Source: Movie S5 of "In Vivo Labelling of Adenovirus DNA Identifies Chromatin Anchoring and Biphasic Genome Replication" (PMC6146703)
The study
The authors put the ANCHOR3 DNA tag into an adenovirus type 5 vector so that viral genomes can be followed by fluorescence in living cells. The vector encodes OR3-GFP, a protein that binds and oligomerizes on the Anch sequence in double-stranded vector DNA, giving a fluorescent spot; unbound OR3-GFP is diffuse.

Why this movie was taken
To film viral genomes together with a cellular protein. U2OS cells stably express mCherry-Mybbp1A, a nucleolar protein that also served in earlier work as a marker of virus-induced postreplication (ViPR) bodies. They were infected with an excess of the E1-deleted tagged vector plus untagged replicative Ad5-ΔE3, which supplies E1. Left: mCherry-Mybbp1A (grey, labelled "ViPR bodies"). Middle: merge, Mybbp1A magenta, OR3-GFP green. Right: OR3-GFP (grey, labelled "AdV genomes"). Widefield Z-projections of 5 sections, one frame per 20 min; printed clock is hours:minutes after infection, 09:00 to 23:20. No scale bar is visible.

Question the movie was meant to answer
How are Mybbp1A and the tagged viral genomes distributed in an infected cell over time, and how do the two signals relate?

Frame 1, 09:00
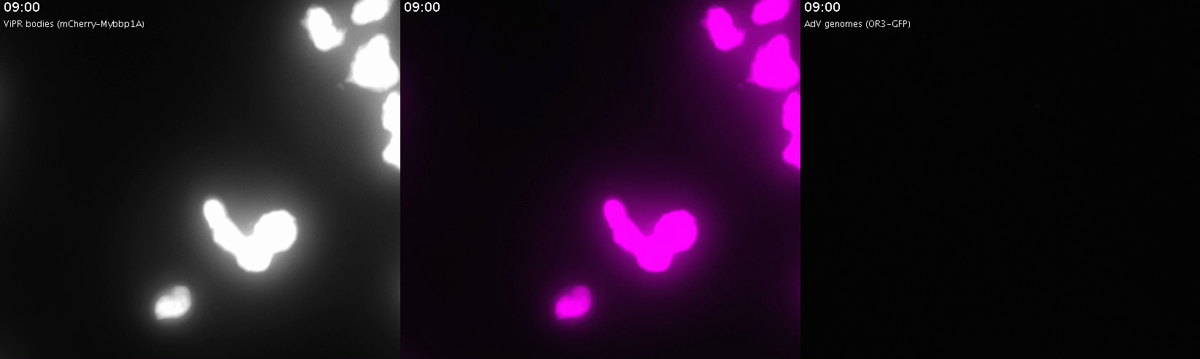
The U2OS cells keep their tagged Mybbp1A packed in nucleoli, the sites where rRNA is made and assembled into ribosomal subunits. In other work, Mybbp1A stays there only while nucleolar RNA is maintained, and moves to the nucleoplasm when rRNA transcription is inhibited [PMC4456663]. Here it fills a large, lobed, V-shaped body and a smaller one, probably nucleoli of one nucleus although no nuclear edge is visible, with more in neighbouring cells. The faint glow around them is partly out-of-focus light, so a small nucleoplasmic pool can't be judged, and saturation hides any substructure.

Two adenoviruses share the infected cells. The replicative Ad5-ΔE3 supplies E1A and E1B, which the tagged vector lacks, so the vector can replicate only where both are present. The vector also encodes its own reporter: OR3-GFP must be made and imported before it can gather on Anch sequences.

At 9 h, diffuse OR3-GFP is not detectable. The one faint speck lies well away from both nucleoli and is more likely a granule than a labelled genome, since there is no visible reporter pool to label with. Genomes may already be in the nucleus unseen. The nucleoli look compact, with no visible sign of viral disruption. The test is whether Mybbp1A leaves them as genomes appear and multiply, and where it settles relative to viral DNA.

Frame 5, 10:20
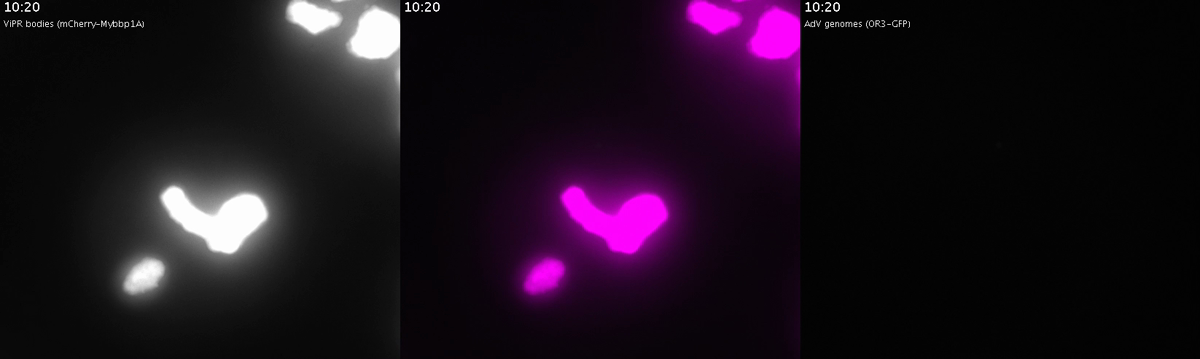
The nucleoli are still holding Mybbp1A, and the infection has not visibly reorganised them by 10:20. The large nucleolus stays one connected, sharply bounded body. Its arms bend and the right lobe merges more smoothly into the base, while the smaller nucleolus goes from notched to oval. Nucleoli behave as viscous, liquid-like condensates in other work, so this is probably ordinary remodelling plus some nuclear rotation or flattening, rather than viral disruption. No new Mybbp1A bodies form outside them.

The two nucleoli shift together and keep roughly the same spacing, which supports their sharing one nucleus. The neighbouring nucleoli change position relative to them, so the cells probably move, although some of the shared shift could be stage drift.

OR3-GFP remains undetectable, with no diffuse pool or clear genome spots. Because the reporter is itself a viral gene product, this cannot separate absent genomes from unlabelled ones, or early gene expression from none.

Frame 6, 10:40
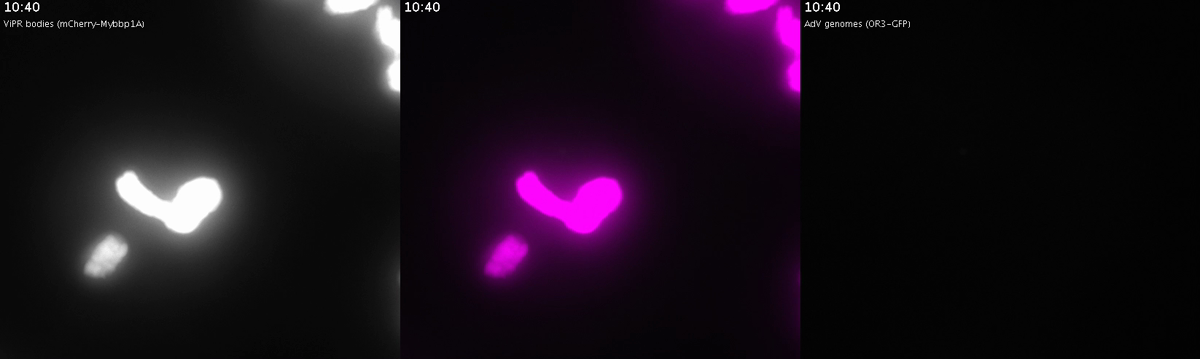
Mybbp1A remains in the nucleoli, and the main change is that the cells are moving. The large nucleolus and its smaller partner travel together, keeping almost the same spacing, while the neighbouring nucleoli shift the opposite way. Stage drift alone cannot do that, so the earlier caution can be eased: at least one cell is migrating or being repositioned, and the shared movement further supports one nucleus holding both nucleoli.

The large nucleolus keeps its V shape as its base rounds off, consistent with slow relaxation of a viscous condensate. The smaller one becomes more rectangular, dimmer and mottled. Mybbp1A may be unevenly distributed among its subcompartments, or a little may have left, but a change in height or focus could also dim it. Saturation prevents checking the larger nucleolus for a matching loss.

No Mybbp1A body forms elsewhere, and OR3-GFP shows no clear pool or genome spots, so nothing yet ties this change to viral replication.

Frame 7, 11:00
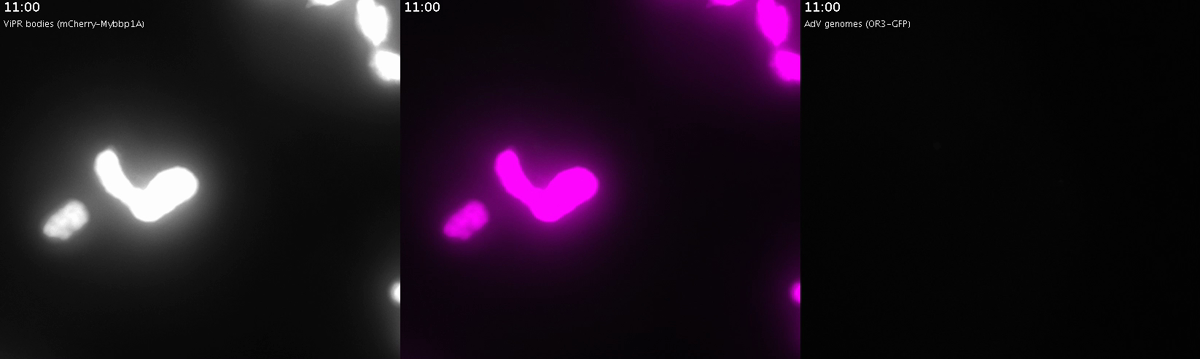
The nucleus is turning as well as moving, carrying its nucleoli as a fixed set. The smaller nucleolus swings about 15° around the large one without changing its spacing, its own long axis tilts the same way, and both arms of the V tilt with it. Stage drift cannot produce rotation, so this is the best evidence yet that both sit in one nucleus. Cytoskeletal forces probably turn it as the cell moves. Neighbouring nucleoli now shift in the same general direction, so some of the translation could be drift.

The smaller nucleolus brightens again while staying mottled and slightly notched. That weakens the earlier suggestion that it was losing Mybbp1A and favours a change in height or focus. Mybbp1A forms no body outside the nucleoli.

OR3-GFP may be just starting to accumulate: a barely perceptible glow now fills a broad, cell-like area around the nucleoli and stops at an edge, about twice as bright as the space beyond. It is too weak to tell from autofluorescence yet. A single speck lies within the open V, but a similar one has been present since 09:00, when it lay outside this region, so it is probably a granule rather than a genome.

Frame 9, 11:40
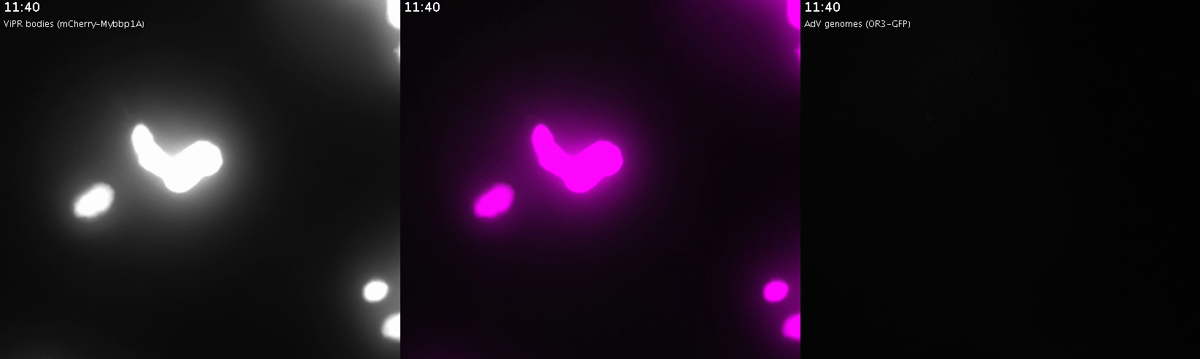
The nucleoli still hold Mybbp1A, while the larger one continues to relax and consolidate. Its V becomes shallower and more compact: the arms shorten, the left arm narrows toward its tip and the right lobe rounds out. This fits surface tension slowly reshaping a viscous condensate, though a change in nuclear tilt could also foreshorten it. The smaller nucleolus keeps its spacing, and turning has largely paused.

That smaller nucleolus first brightens on one side, then becomes bright and smooth throughout. This argues further against sustained loss of Mybbp1A and suggests focus or tilt, although saturation now hides its interior. The lower neighbour moves into view and then slips back as the other nucleoli shift the same way, so drift may contribute to the later movement.

The glow that OR3-GFP would give continues to rise very slightly across the cell, which makes new reporter more likely than fixed autofluorescence. A faint Mybbp1A wisp appears at the left arm's tip, with a barely detectable OR3-GFP speck nearby. Both are too near background to call a genome or a ViPR body, and replication is not yet visible.

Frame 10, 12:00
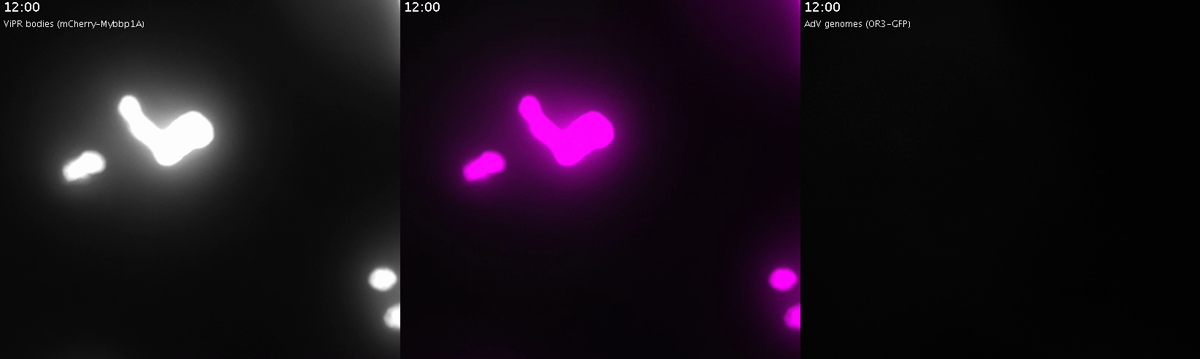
The nucleoli keep changing shape while retaining Mybbp1A, but not simply by rounding up. In the larger one the left arm straightens and narrows just behind a rounded tip, and the V deepens slightly. The smaller one goes from a smooth oval to a waisted, two-lobed body, its wider lobe facing its partner. Surface tension alone should erase such waists, so the steady relaxation I described at 11:40 looks too simple. Surrounding chromatin or nuclear deformation may be pulling on these condensates, or a tilt may be exposing lobes already there. Neither body separates.

The pair moves together at nearly constant spacing, farther than the neighbouring nucleoli, which shift partly the same way. Drift may explain the shared part, and movement of the cell or nucleus the rest.

The faint Mybbp1A wisp at the arm's tip is gone, so it was not a lasting ViPR body. OR3-GFP is still only a very faint, slowly rising haze over the cell, without convincing genome spots, so nothing links this remodelling to viral replication.

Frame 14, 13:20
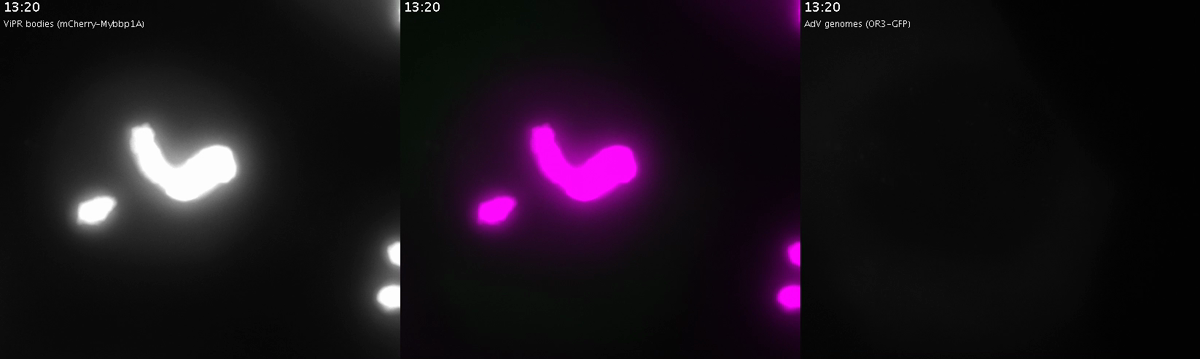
The infected cell is now accumulating OR3-GFP. The diffuse haze that had been creeping up since about 11:00 becomes plain around 12:40 and by 13:20 fills a broad, cell-like outline around the two nucleoli, at roughly four to five times the level outside the cell. A steady rise favours new reporter over autofluorescence, so at least some vector DNA has reached the nucleus and been expressed, but a diffuse pool does not show replication. By 13:20 the haze is weaker in a rounded area around the nucleoli, probably the nucleus, which suggests that much of the new protein is still cytoplasmic. No convincing genome spot stands out. The brightest specks cluster at the edge of this area, and some at 13:00 appear in both channels, so autofluorescent granules could explain them; a few weaker ones inside the area are close to noise.

Mybbp1A remains nucleolar. The smaller nucleolus dims and mottles at 12:20–12:40, then brightens and shortens, so it is not steadily losing protein. Focus or tilt could explain the cycle. Its partner's V opens into a smoother curve. After 12:20, this pair and the neighbouring nucleoli move in opposite directions, confirming real cell or nuclear movement beyond drift.

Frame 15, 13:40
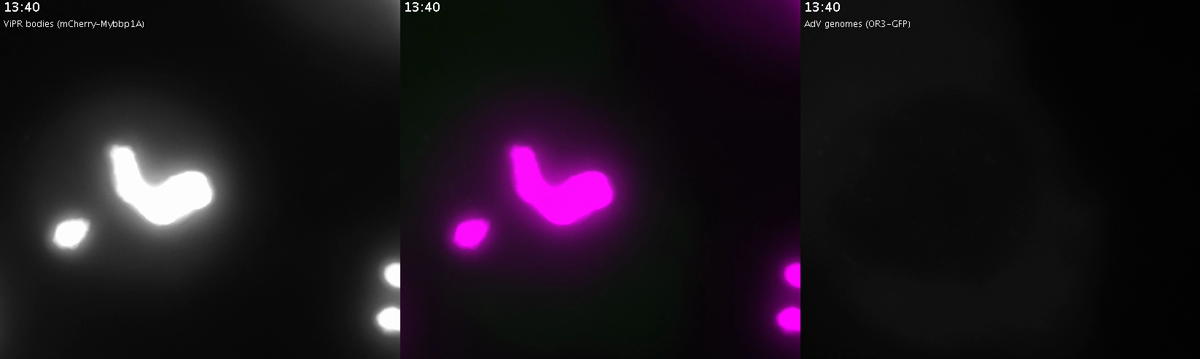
The infected cell is building up OR3-GFP and now shows the first likely vector genomes. The cytoplasmic haze is about half as strong again as at 13:20 and outlines a darker oval that encloses both Mybbp1A-filled nucleoli, most likely the nucleus. This clearer nuclear boundary supports both nucleoli belonging to one nucleus. The reporter is mostly cytoplasmic, perhaps because it is being made faster than it is imported.

About ten faint, point-like OR3-GFP specks appear within the nuclear oval, at several times their density in the surrounding cytoplasm and without matching Mybbp1A points. They are only just above the haze, and in a projection some could lie over or under the nucleus, but their concentration there favours Anch-bound genomes. Few dim points fit incoming or early vector DNA, so expression and nuclear delivery are supported but replication is not.

Mybbp1A stays nucleolar and forms no body elsewhere. The large nucleolus bends back into a sharper V, reversing part of its earlier opening, while the smaller one becomes rounder. The neighbours share much of the movement along one axis, which could be drift, but little along the other, so the nucleus or cell itself is moving.

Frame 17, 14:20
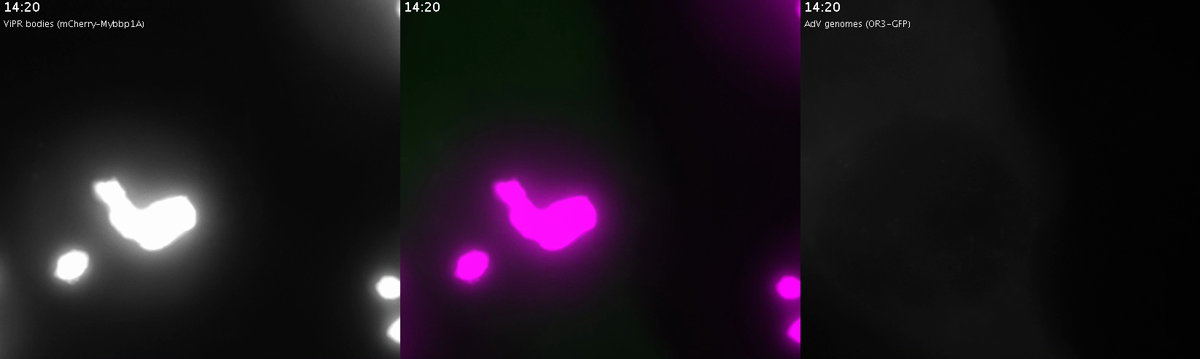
The infected cell continues to build up OR3-GFP, mostly outside the nucleus. The haze is still faint but about 40% stronger than at 13:40, especially beyond the left arm's tip. A steady rise fits new synthesis from vector DNA better than fixed autofluorescence. The interior of the nucleus brightens more slowly.

A dozen or more faint OR3-GFP specks now lie inside the nuclear oval, several of them close to the margin of the large nucleolus and almost none over its body. They remain far denser than in the cytoplasm at 14:00, which strengthens the reading that they are vector genomes. Their number does not clearly grow between 14:00 and 14:20, so replication is still not shown.

The haze edge on the side away from the smaller nucleolus draws in toward the nucleus, probably a retracting cell margin. Most of the nuclear movement before 14:00 is shared with the neighbours, so could be drift; afterward this nucleus moves while they barely shift.

Mybbp1A stays nucleolar. The line joining the two nucleoli turns by about 7°, and the left arm swings the same way, suggesting nuclear rotation. The arm turns farther and develops a waist behind a squared tip, while the nucleoli move slightly closer, so local deformation or tilt must contribute. The tip does not detach, and no ViPR body appears.

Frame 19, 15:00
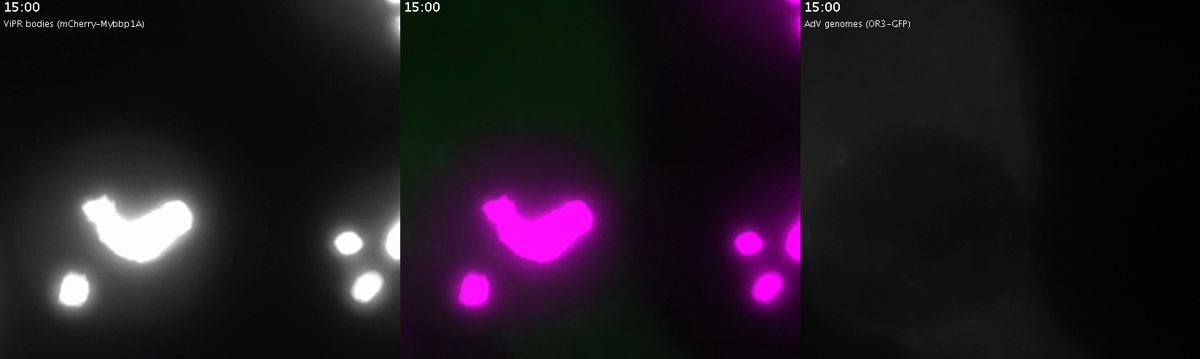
The infected cell goes on accumulating OR3-GFP, still mostly in the cytoplasm, so the nuclear oval around the nucleoli stands out more sharply. The rise supports continued vector expression, with import or nuclear retention lagging behind. Some soluble reporter is probably inside the nucleus too, because the large nucleolus shows as a slightly darker shape within it.

Faint OR3-GFP specks persist inside the nucleus, several lining the margin of the large nucleolus. They are probably vector genomes, but their number has levelled off at a dozen or so, and the brightest speck of all sits just outside the nuclear edge, where a cytoplasmic granule is likelier. Replication is still not shown.

The cell margin facing the neighbour moves outward again beyond the left arm's tip, so the retraction noted at 14:20 was not sustained. The neighbour's nucleoli come closer while moving opposite to the infected nucleus along one axis, so drift alone cannot explain this.

Mybbp1A stays nucleolar. Mainly after 14:40, the smaller nucleolus swings about 10° around its partner, and the V's arms turn the same way, as expected from nuclear rotation. The left arm's waist broadens and its tip shortens into the body, making a thicker crescent. That suggests the waist was reversible nucleolar deformation or a tilt effect, not the start of a separating ViPR body.

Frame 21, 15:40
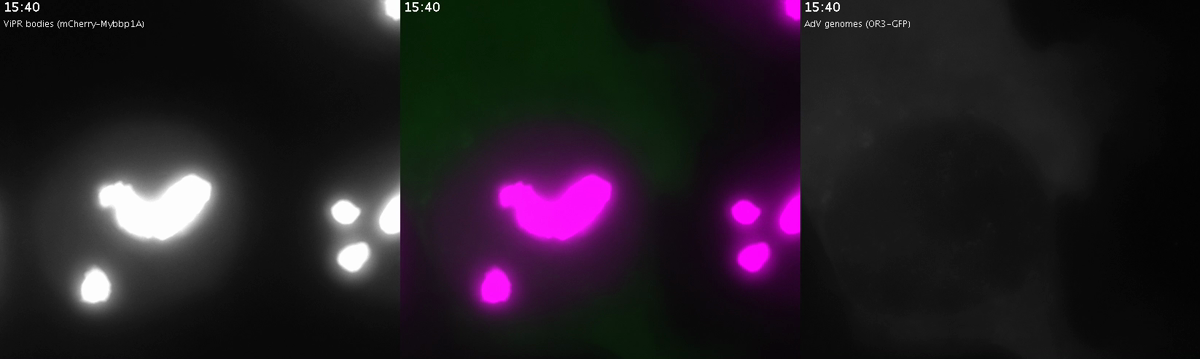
The infected cell is still building up OR3-GFP and now spreads toward its neighbour. Between 15:20 and 15:40 its haze-filled margin pushes out a broad lobe beside the nucleus, leaving a concave edge farther along, as an advancing lamella might. The nucleus shifts the same way, perhaps drawn along by the cytoskeleton. All the nucleoli share the other component of this step, probably drift, but the neighbours barely join the sideways movement. Before that, the neighbours moved while this nucleus stayed nearly still.

The stronger haze supports ongoing vector expression, with the nucleus still comparatively dark although it is brightening too. About a dozen faint OR3-GFP specks remain inside it, some along the nucleolar margin, so the likely genomes persist without clearly multiplying. A brighter speck just outside the nuclear rim moves with the cell and could be a cytoplasmic granule.

Mybbp1A stays nucleolar. In the same step the two nucleoli move about 10% farther apart, so the nucleus may be widening or flattening. The V's left arm forms a rounded, undercut knob again, so the consolidation I described at 15:00 did not last. The knob stays attached, and no ViPR body is visible.

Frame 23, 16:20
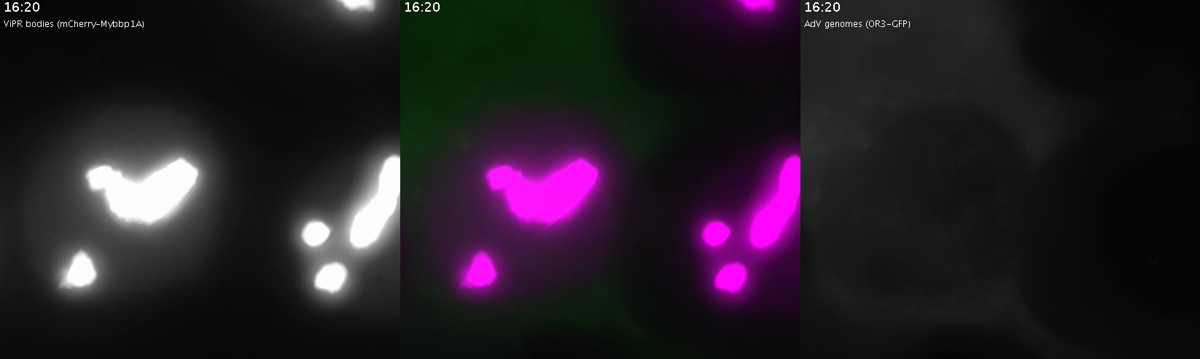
The infected cell is being crowded by its neighbour, and the broad lobe it had extended at 15:40 gives way to a narrow wedge beside a rounded, dark indentation. The neighbour's nucleoli move toward the infected cell, fastest before 16:00, and also move opposite to the infected nucleus along the other axis, so drift cannot explain the approach. The neighbour probably pushes or slides over the lobe, although active retraction could contribute. The indentation is the neighbour itself: very faint OR3-GFP now outlines its darker nucleus, which holds a few specks at 16:20, so it is probably infected and just starting to express the vector.

In the first cell the cytoplasmic OR3-GFP shows no clear further rise, so accumulation there may have slowed, while the nuclear level creeps up. Intranuclear specks become more numerous by 16:20, about twenty against a dozen before, which is suggestive of more labelled genomes but not yet of replication. One speck near the nuclear rim stays nearly still as the nucleus moves, favouring a cytoplasmic granule.

Mybbp1A stays nucleolar. The V's knob remains attached and squares off, while the smaller nucleolus becomes triangular, with a dim Mybbp1A fringe at one corner at 16:20. The fringe could be a small protrusion or an out-of-focus edge; seen once and still attached, it is not a ViPR body.

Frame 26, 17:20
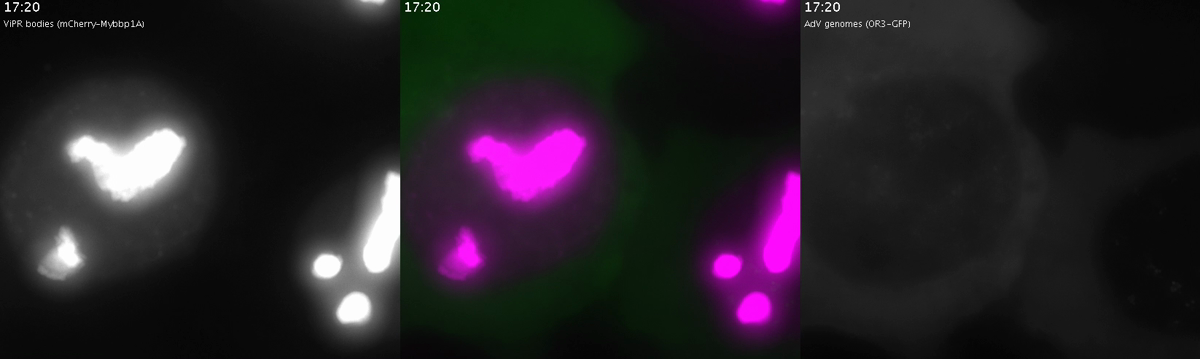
The infected nucleus is probably starting to release Mybbp1A from its nucleoli, the first change that looks like disruption. Small Mybbp1A specks appear in the nucleoplasm at 16:40 and become more numerous by 17:20, mostly toward the nuclear edge. The smooth haze behind them rises only slightly, and the neighbour's nucleus has a similar bounded haze, so the specks are the more telling sign. The smaller nucleolus's dim fringe grows steadily into a broad lobe as its bright core shrinks, which argues against the out-of-focus edge I suggested at 16:20. The larger nucleolus becomes ragged along its margin. The neighbour's nucleoli stay smooth and saturated, so a general focus change is unlikely, though local flattening could contribute. The specks are too weak to call ViPR bodies.

OR3-GFP stays mainly cytoplasmic in this cell. The faint specks in its nucleus, probably genomes, persist at roughly twenty and begin to gather in the notch of the V by 17:20. The neighbour's reporter haze strengthens markedly, outlining a dark nucleus with a few sharper specks, so it too is probably infected and later to express. Viral replication may be driving the nucleolar change, but genome foci do not yet show it.

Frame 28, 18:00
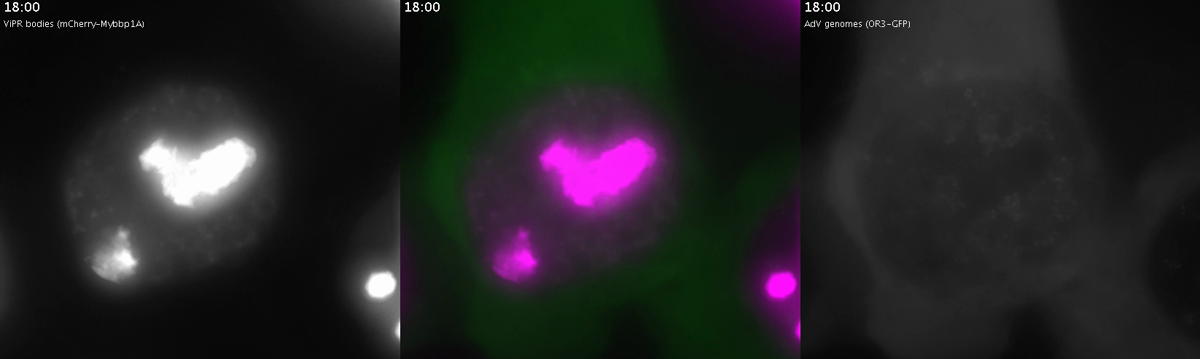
The infected nucleus now looks more clearly committed to viral reorganisation. Its nucleoplasmic Mybbp1A gains many more faint specks, especially toward the nuclear edge, and by 18:00 some join into small rings around dark centres, which supports release from nucleoli into new structures. Loss is not uniform: the large nucleolus's left arm and base turn dim and mottled at 17:40, then partly brighten by 18:00, so some of that dip was probably focus or tilt. What lasts is its ragged, angular margin and the smaller nucleolus's pale, frayed lobe, while a neighbour's nucleolus stays smooth and compact. The rings could be early ViPR bodies but are too faint to identify.

OR3-GFP specks, about two dozen at 17:20, more than double within this nucleus by 18:00, clustering in the notch of the V and beside its right arm, with a darker zone over the arm itself. These are probably vector genomes kept out of the nucleolus. After hours at low numbers, their increase is the first clear hint of replication, although more reporter binding existing genomes would look the same. They show no clear match to the Mybbp1A specks.

